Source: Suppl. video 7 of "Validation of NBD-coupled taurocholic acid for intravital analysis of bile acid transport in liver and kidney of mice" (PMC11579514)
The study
The authors make a fluorescent bile acid, 3β-NBD-TCA, and test whether it can be used to follow bile acid transport, in cultured cells and by two-photon imaging of liver and kidney in live anaesthetised mice.

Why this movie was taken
It is the kidney recording with an added drug. The mouse lacks the Oatp1a/1b carrier cluster and received Myrcludex B (inhibitor of the liver bile acid carrier Ntcp; 5 mg/kg intravenously, 30 min before) and AS0369 (inhibitor of the bile acid carrier Asbt; 60 mg/kg by mouth, 2 h before). Red: TMRE, a mitochondrial membrane potential marker; blue: Hoechst 33258, nuclei; green: 3β-NBD-TCA, 100 µg injected into the tail vein a few seconds after recording starts. The authors measure green signal in peritubular capillaries, tubular lumen and tubular epithelial cells. Single panel; printed clock 0.0 to 30.2 min; scale bar 50 µm.

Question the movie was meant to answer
With Asbt inhibited, where in the kidney does the green bile acid signal appear, and how does it change over time in each compartment?

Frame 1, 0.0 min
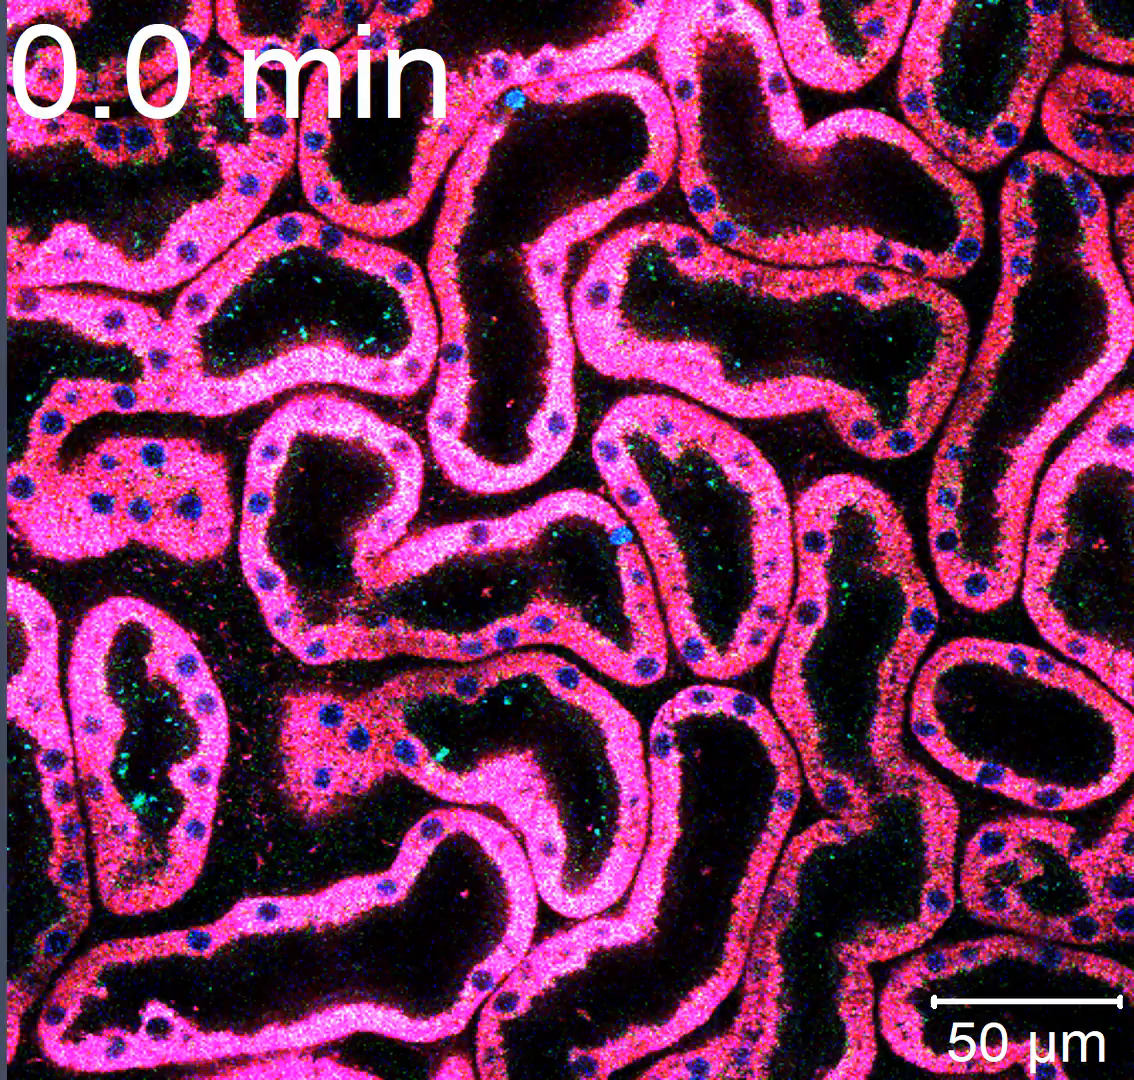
The field shows kidney cortex in a living mouse: tubules, probably mostly proximal, cut at various angles, with peritubular capillaries in the narrow spaces between them. Bile acids small enough and unbound enough to pass the glomerular filter enter the tubular fluid. Normally Asbt on the apical membrane of proximal cells takes them back up with sodium, using the gradient that the mitochondria-fuelled basolateral Na⁺/K⁺-ATPase maintains, and basolateral carriers return them to blood. Here Asbt is inhibited, while Ntcp blockade and loss of Oatp1a/1b should limit liver clearance and keep more 3β-NBD-TCA in the circulation. The test is whether the filtered bile acid stays in the lumen, bypassing the epithelial cells, or still enters them by another route.

At this baseline most of the epithelium looks healthy. TMRE fills the cells, so their mitochondria are polarised, and Hoechst-labelled nuclei sit in an orderly row around open lumens, consistent with continuing filtration. Two wall nuclei are already unusually bright in Hoechst, so these cells may be more permeable before any bile acid arrives. The capillaries and the wider space among the tubules carry almost no NBD signal, so the bolus has not arrived. The epithelium itself already gives about five times more signal in the NBD channel than those spaces, probably from its own autofluorescence, so later uptake can be judged only as a rise above this level. Sparse bright specks in some lumens also predate the dye and set the luminal background.

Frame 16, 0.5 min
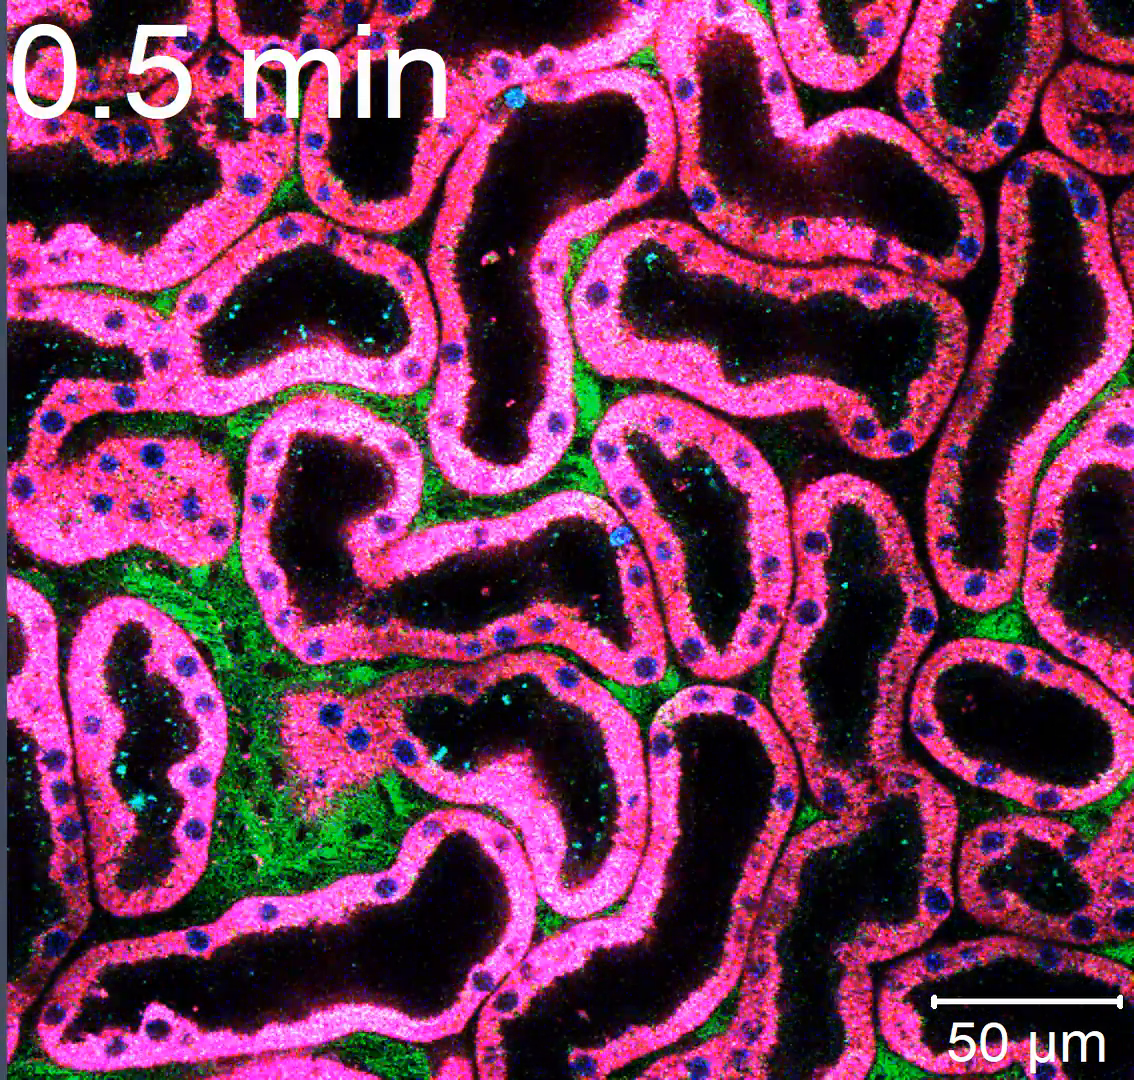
The injected 3β-NBD-TCA has reached the cortex in the blood but has not visibly crossed into the tubules. The spaces between tubules stay dark until about 0.3 min, then light up within seconds, as expected for a bolus carried by flow. Discrete peritubular capillaries fill first, and their streaky texture probably comes from moving red cells that exclude the dye. A weaker, more even signal then spreads between these channels, and by 0.5 min the early ones stand out less. This may be the first-pass peak mixing into the circulation, together with slower vessels filling or leakage through fenestrated endothelium into the interstitium. Some intertubular spaces remain dark, so perfusion is uneven or those vessels lie out of focus.

The lumens show no new NBD signal: albumin binding probably limits filtration, and any filtrate is still too dilute to see. The epithelial cells show no clear NBD gain either, so there is no sign yet of rapid basolateral uptake, and their TMRE is essentially unchanged.

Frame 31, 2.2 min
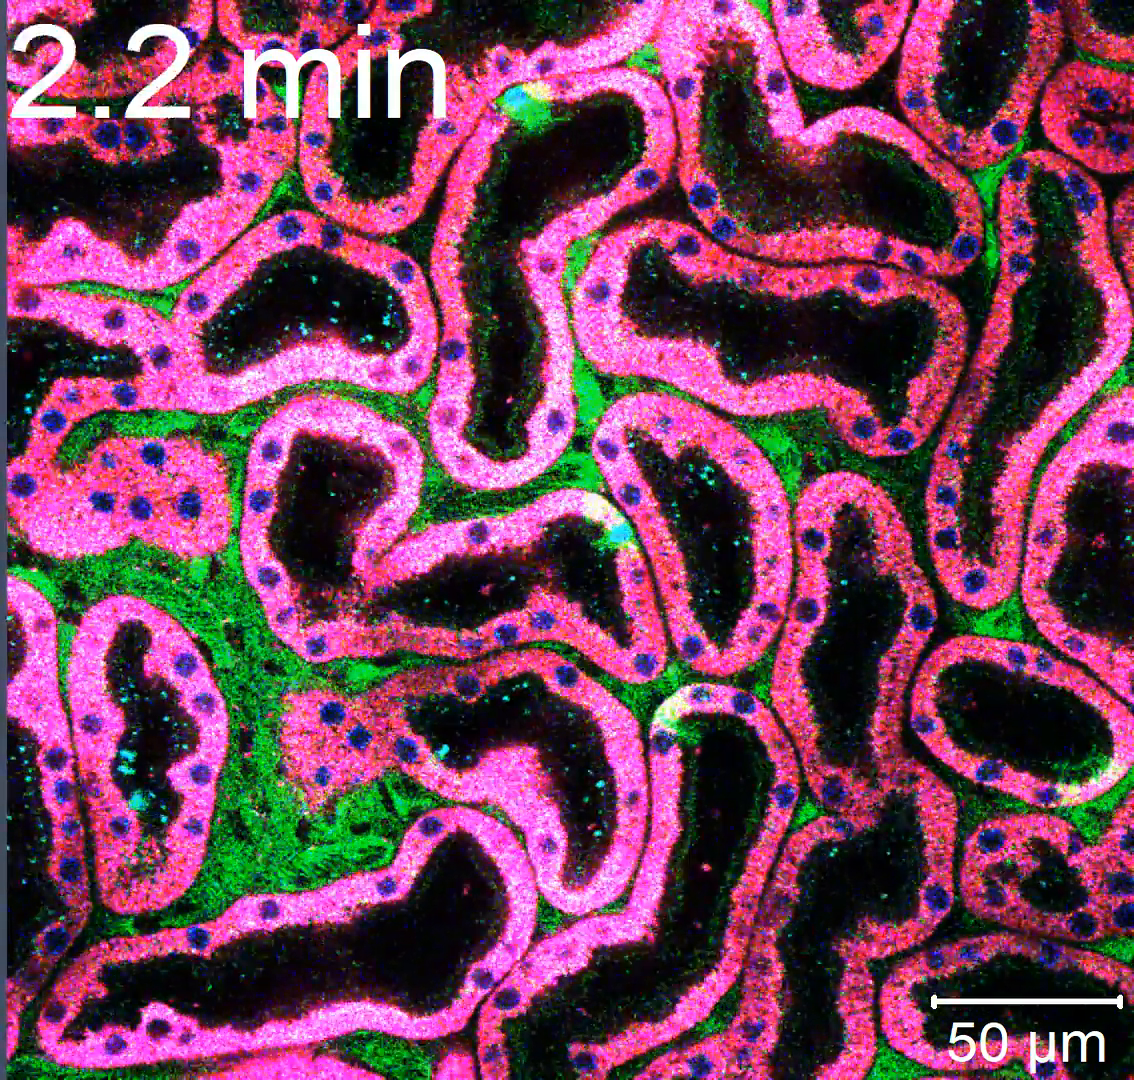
The kidney is now moving 3β-NBD-TCA out of the blood. The intertubular compartment still carries the strongest NBD signal, and by 2.2 min it includes most of the spaces that were dark earlier, so those were probably slow-filling rather than unperfused. From about 1.2 to 1.5 min a faint NBD haze appears in some lumens, strongest along the apical border, while TMRE there stays flat. This fits early filtrate reaching segments at different times; the rim may be bile acid held at the brush border, but does not by itself show uptake.

A few isolated epithelial cells take up NBD strongly, two of them from about 0.5 to 0.6 min and two more by about 1.5 min. The first two precede visible luminal signal, favouring entry from the blood side, and by 1.5 min apical plumes extend from some of them into the lumen, suggesting leakage or secretion. Two sites adjoin nuclei that were Hoechst-bright before the dye, suggesting damaged, permeable cells, yet several patches keep TMRE, so selective uptake remains possible.

Most of the epithelium gains a diffuse NBD signal, about a quarter above its own background by 2.2 min, with TMRE unchanged. Some may be light from the bright capillaries alongside, so real bulk uptake is not yet certain.

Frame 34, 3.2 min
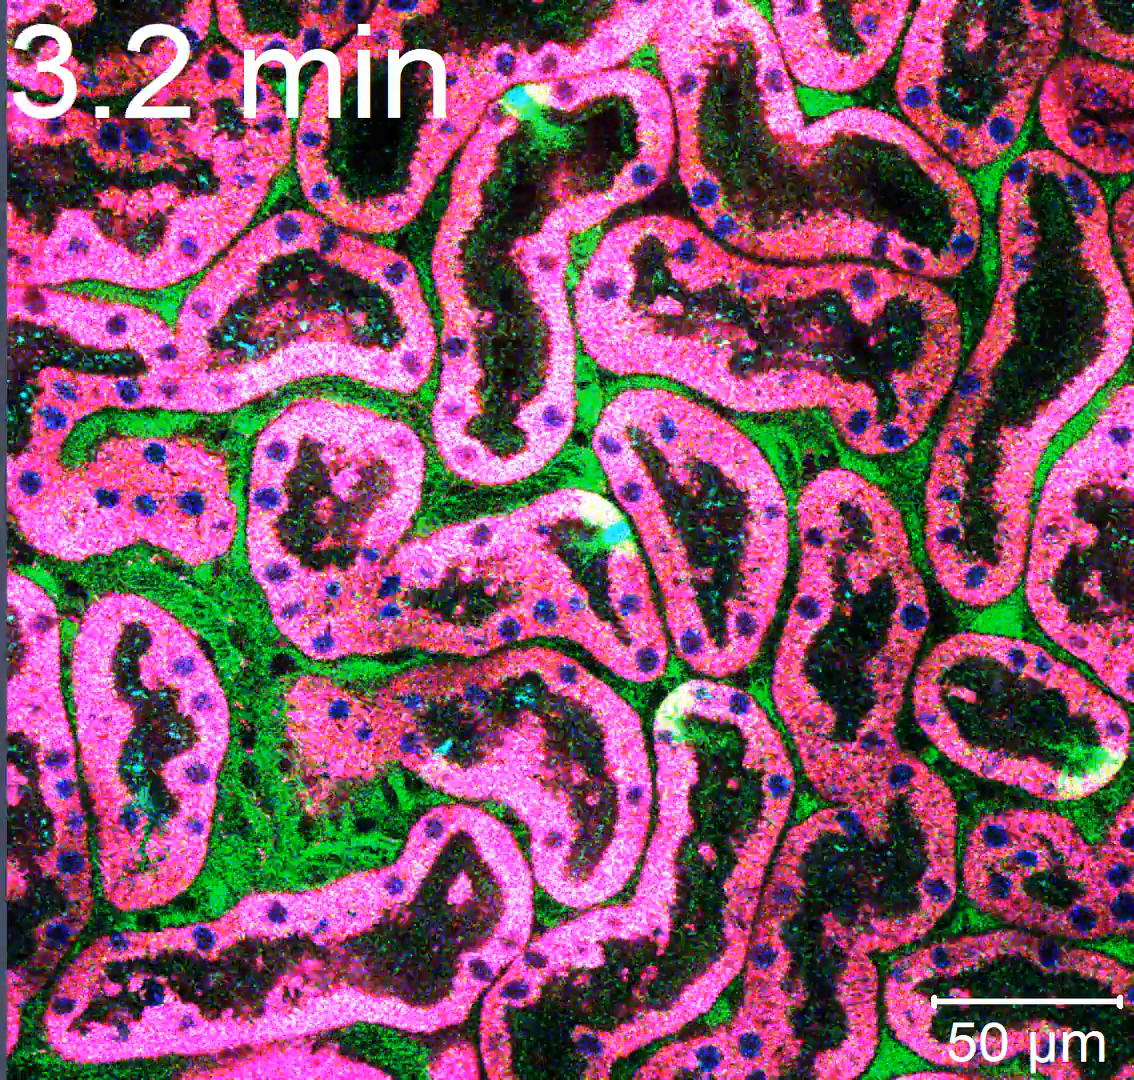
Many tubules close down: lumens begin to narrow by about 2.5 min, and by 3.2 min their open area has fallen by about 40%. Outer tubule outlines barely change, while TMRE-bearing epithelium bulges inward and islands of it appear within the lumens. One tall tubule stays largely open, so the change is not uniform. A fall in filtration pressure, letting the lumens collapse, could do this, as could cell swelling or apical blebbing. The kidney, still until about 2 min, also starts to shift by about 1 µm, and nuclei newly enter view, so a small depth change cutting through folded walls may contribute. TMRE stays strong, arguing against acute mitochondrial failure.

NBD haze now reaches most lumens and extends past the apical rim, consistent with continuing filtration or slower washout; TMRE speckle rises there too, so some is probably out-of-focus light. The NBD-rich cells keep their apical plumes, which grow longer. The intertubular compartment stays at its brightest, and the epithelium as a whole reaches about 40% more NBD signal than its own background. Part of that may be light from neighbouring capillaries, but it fits some bile acid already entering cells despite Asbt inhibition.

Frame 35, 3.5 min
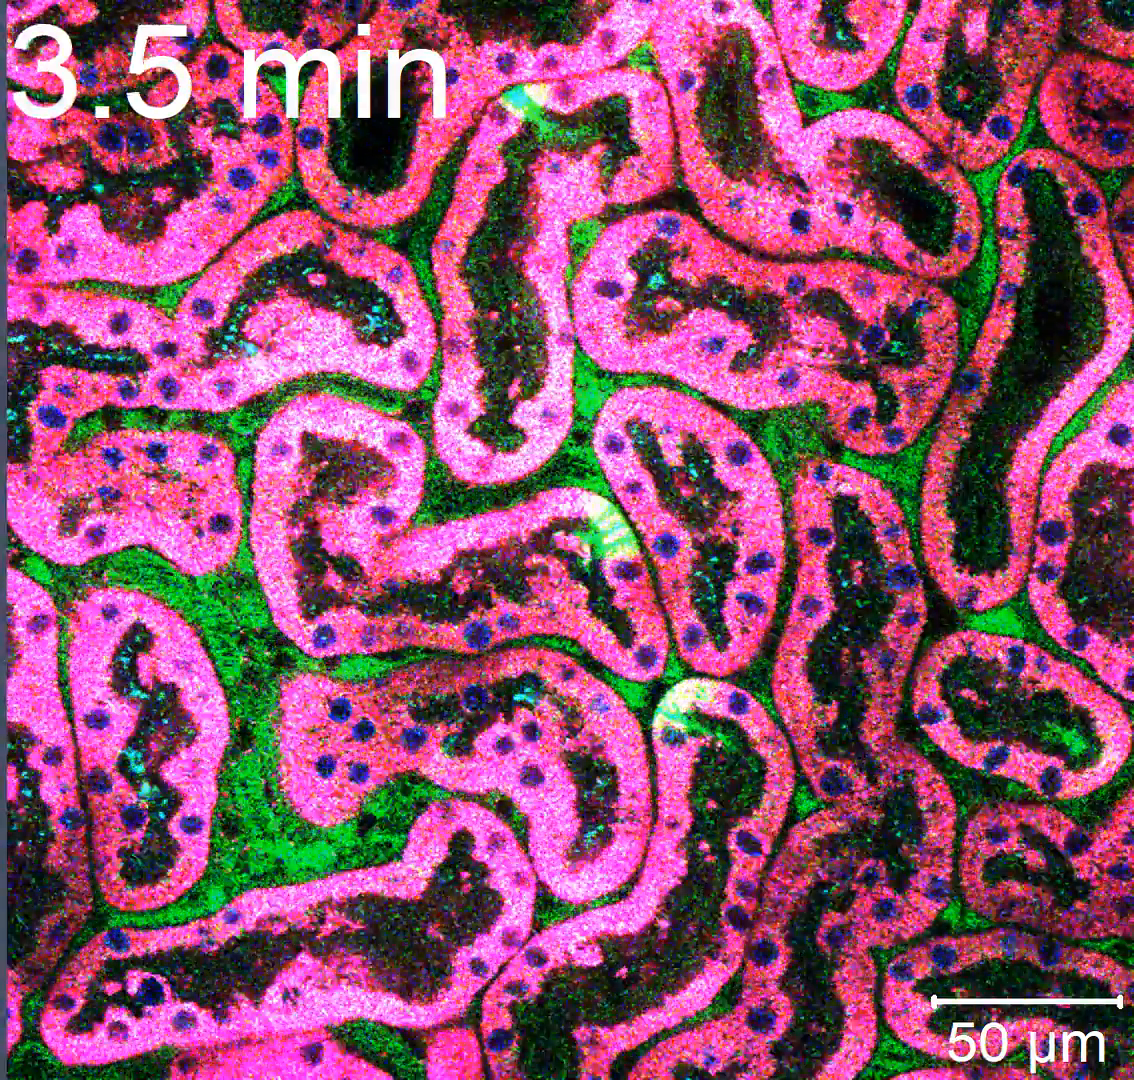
The tubules keep closing over these 20 s, and the depth at which they are cut also changes. Several lumens shrink to about a quarter to a third of their open size, while different nuclei come into view in almost every tubule at once. The abrupt change of nuclei fits a depth shift. That shift alone does not explain the closure, because one tall tubule stays about as open as before while its neighbours shut. Real narrowing, whether from lost filtration pressure or cell swelling, therefore probably combines with a small movement of the kidney.

The shift limits what the NBD-rich cells can tell us. In one small tubule the cell's signal disappears from the wall while a patch remains in the lumen; this may look like emptying into the lumen, but the cell has probably left the plane. Another loses its Hoechst-bright nucleus from view and shows NBD stripes running from base to apex, probably because the plane now cuts another level of the cell; dye along basolateral infoldings between aligned mitochondria could give such stripes.

NBD remains strongest between tubules and fainter in lumens. Most epithelial cells keep their TMRE, and their modest diffuse NBD gain is unchanged.

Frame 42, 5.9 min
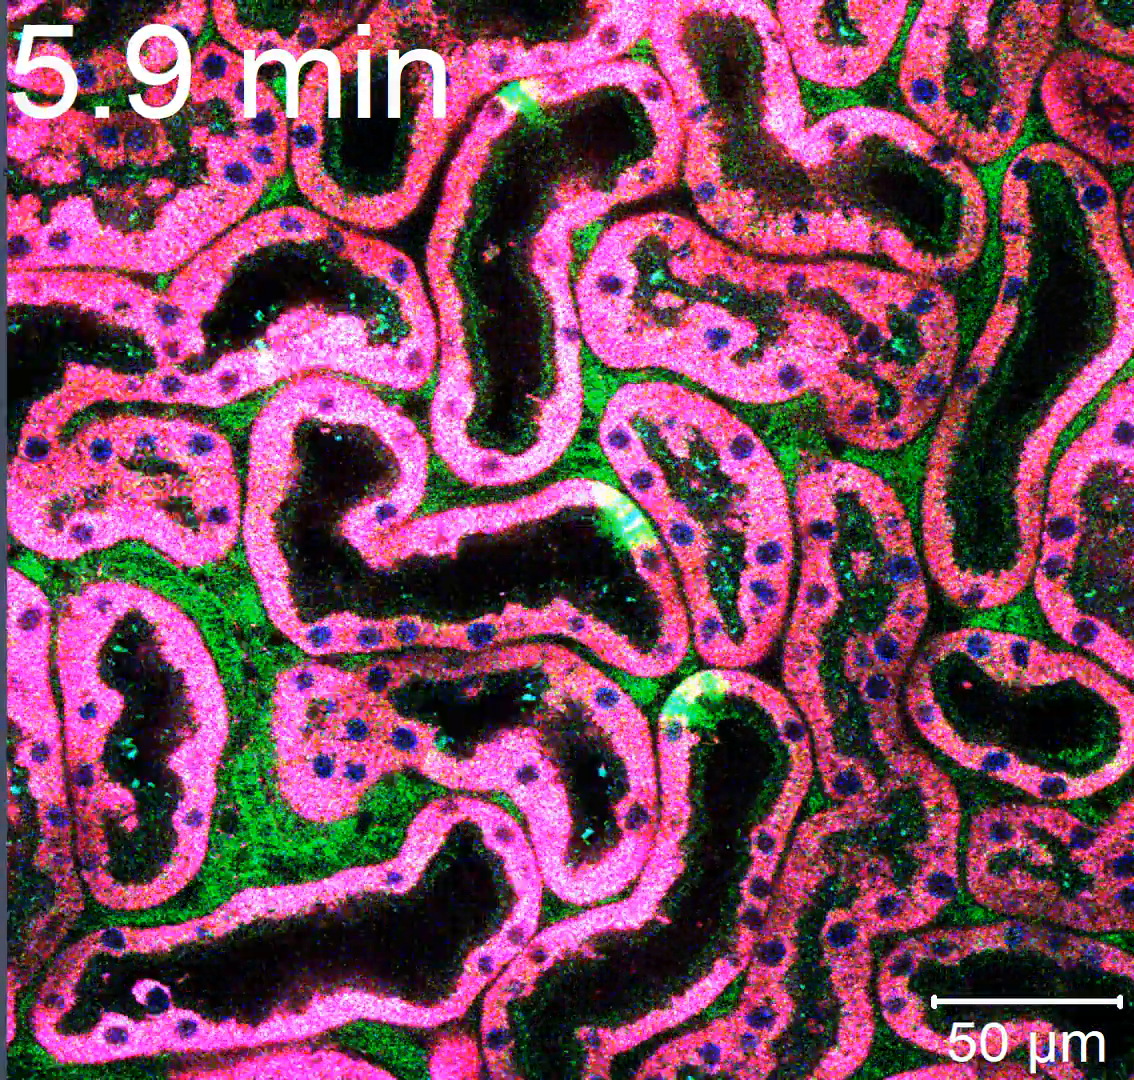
The tubules stay closed until about 4 min, then reopen one after another, most probably as filtration pressure and fluid flow return. One long proximal-looking tubule begins to open at 4.2 min, others follow at about 4.9, 5.2 and 5.5 min, and several more only at 5.9 min, while a few remain narrow. Within each, the epithelium flattens and the outer wall widens slightly, while many of the same nuclei stay in view. Such staggered opening does not fit a single depth shift and argues that the narrowing was mostly real collapse. A transient drop in blood pressure or filtration could explain it, but the movie does not measure either.

Opened lumens lose their NBD haze and TMRE speckle together, leaving a faint NBD rim. Some haze was therefore probably light from nearby epithelium, and fresh filtrate may dilute the rest. In one small tubule the luminal NBD patch mostly disappears on opening, consistent with washout. Intertubular NBD fades slightly; most cells retain TMRE, and their NBD signal stays about 40% above its own background.

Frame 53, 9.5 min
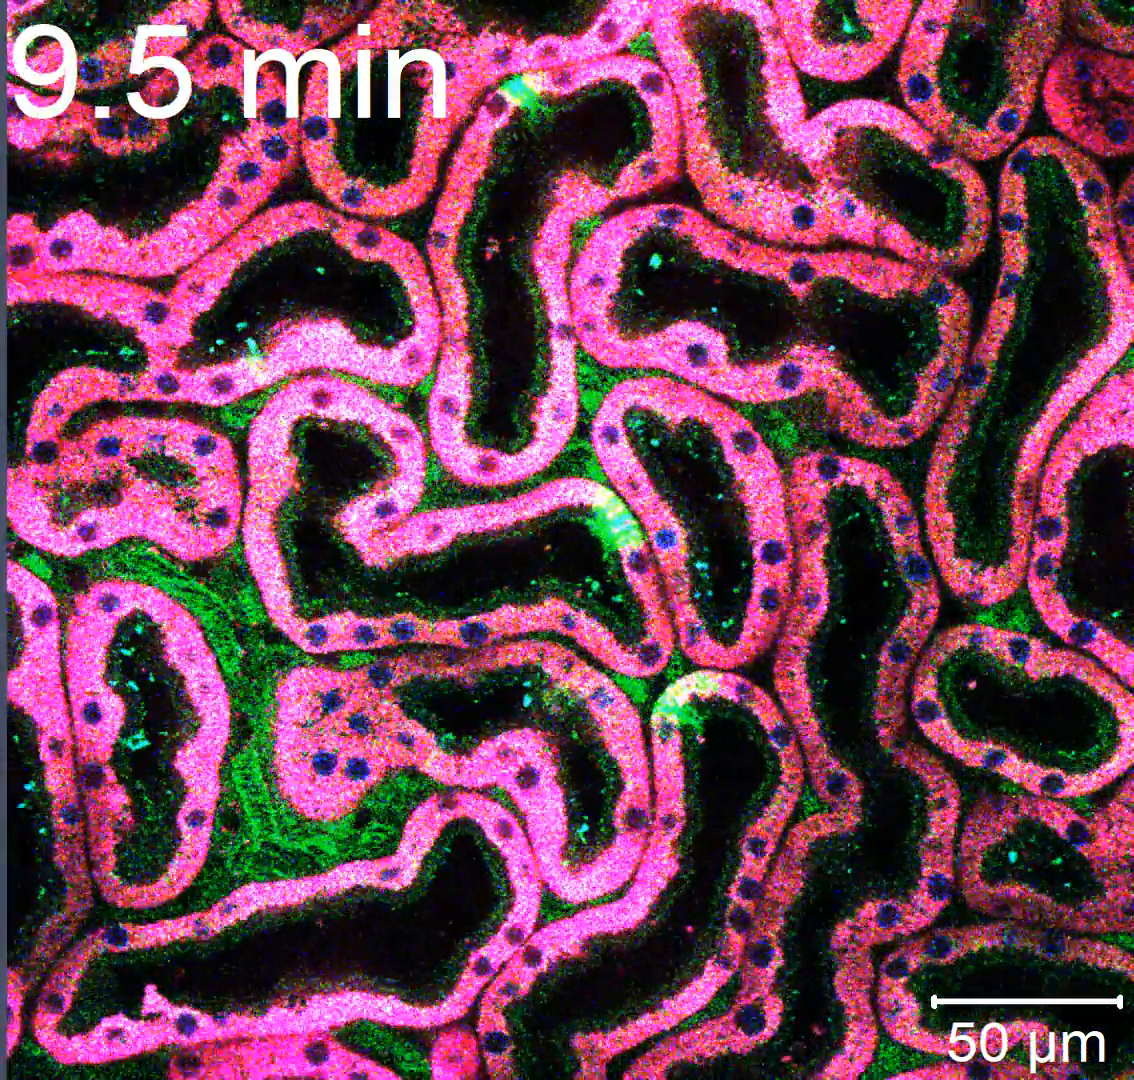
The remaining collapsed tubules refill, and by about 6.9 min nearly every lumen is open and stays open. One oval tubule opens at 6.5 min, and two tubules still folded shut then are wide open at 6.9 min. Such abrupt, tubule-by-tubule opening fits returning filtrate pressure that unfolds each wall, and it further supports a temporary, reversible loss of flow. TMRE persists through the whole episode, so the cells probably avoided serious energy failure.

Intertubular NBD continues to fade, probably as 3β-NBD-TCA leaves the blood. One strip darkens abruptly as the adjacent tubule opens, so local squeezing or displacement of a capillary contributes too. In the widest space, streaks stand out again, consistent with capillaries still carrying dye.

Reopened lumens have dark centres and an NBD rim along the brush border about twice as bright as before the dye, with no matching rise in TMRE, so filtered bile acid is either dilute or held at the apical surface. The few NBD-rich cells keep their signal. The rest of the epithelium holds its modest NBD gain, about a third above background, even as the capillaries fade. Nuclei stand out darker against the cytoplasm than at baseline, so part of this signal probably lies inside the cells: Asbt inhibition has not prevented all entry.

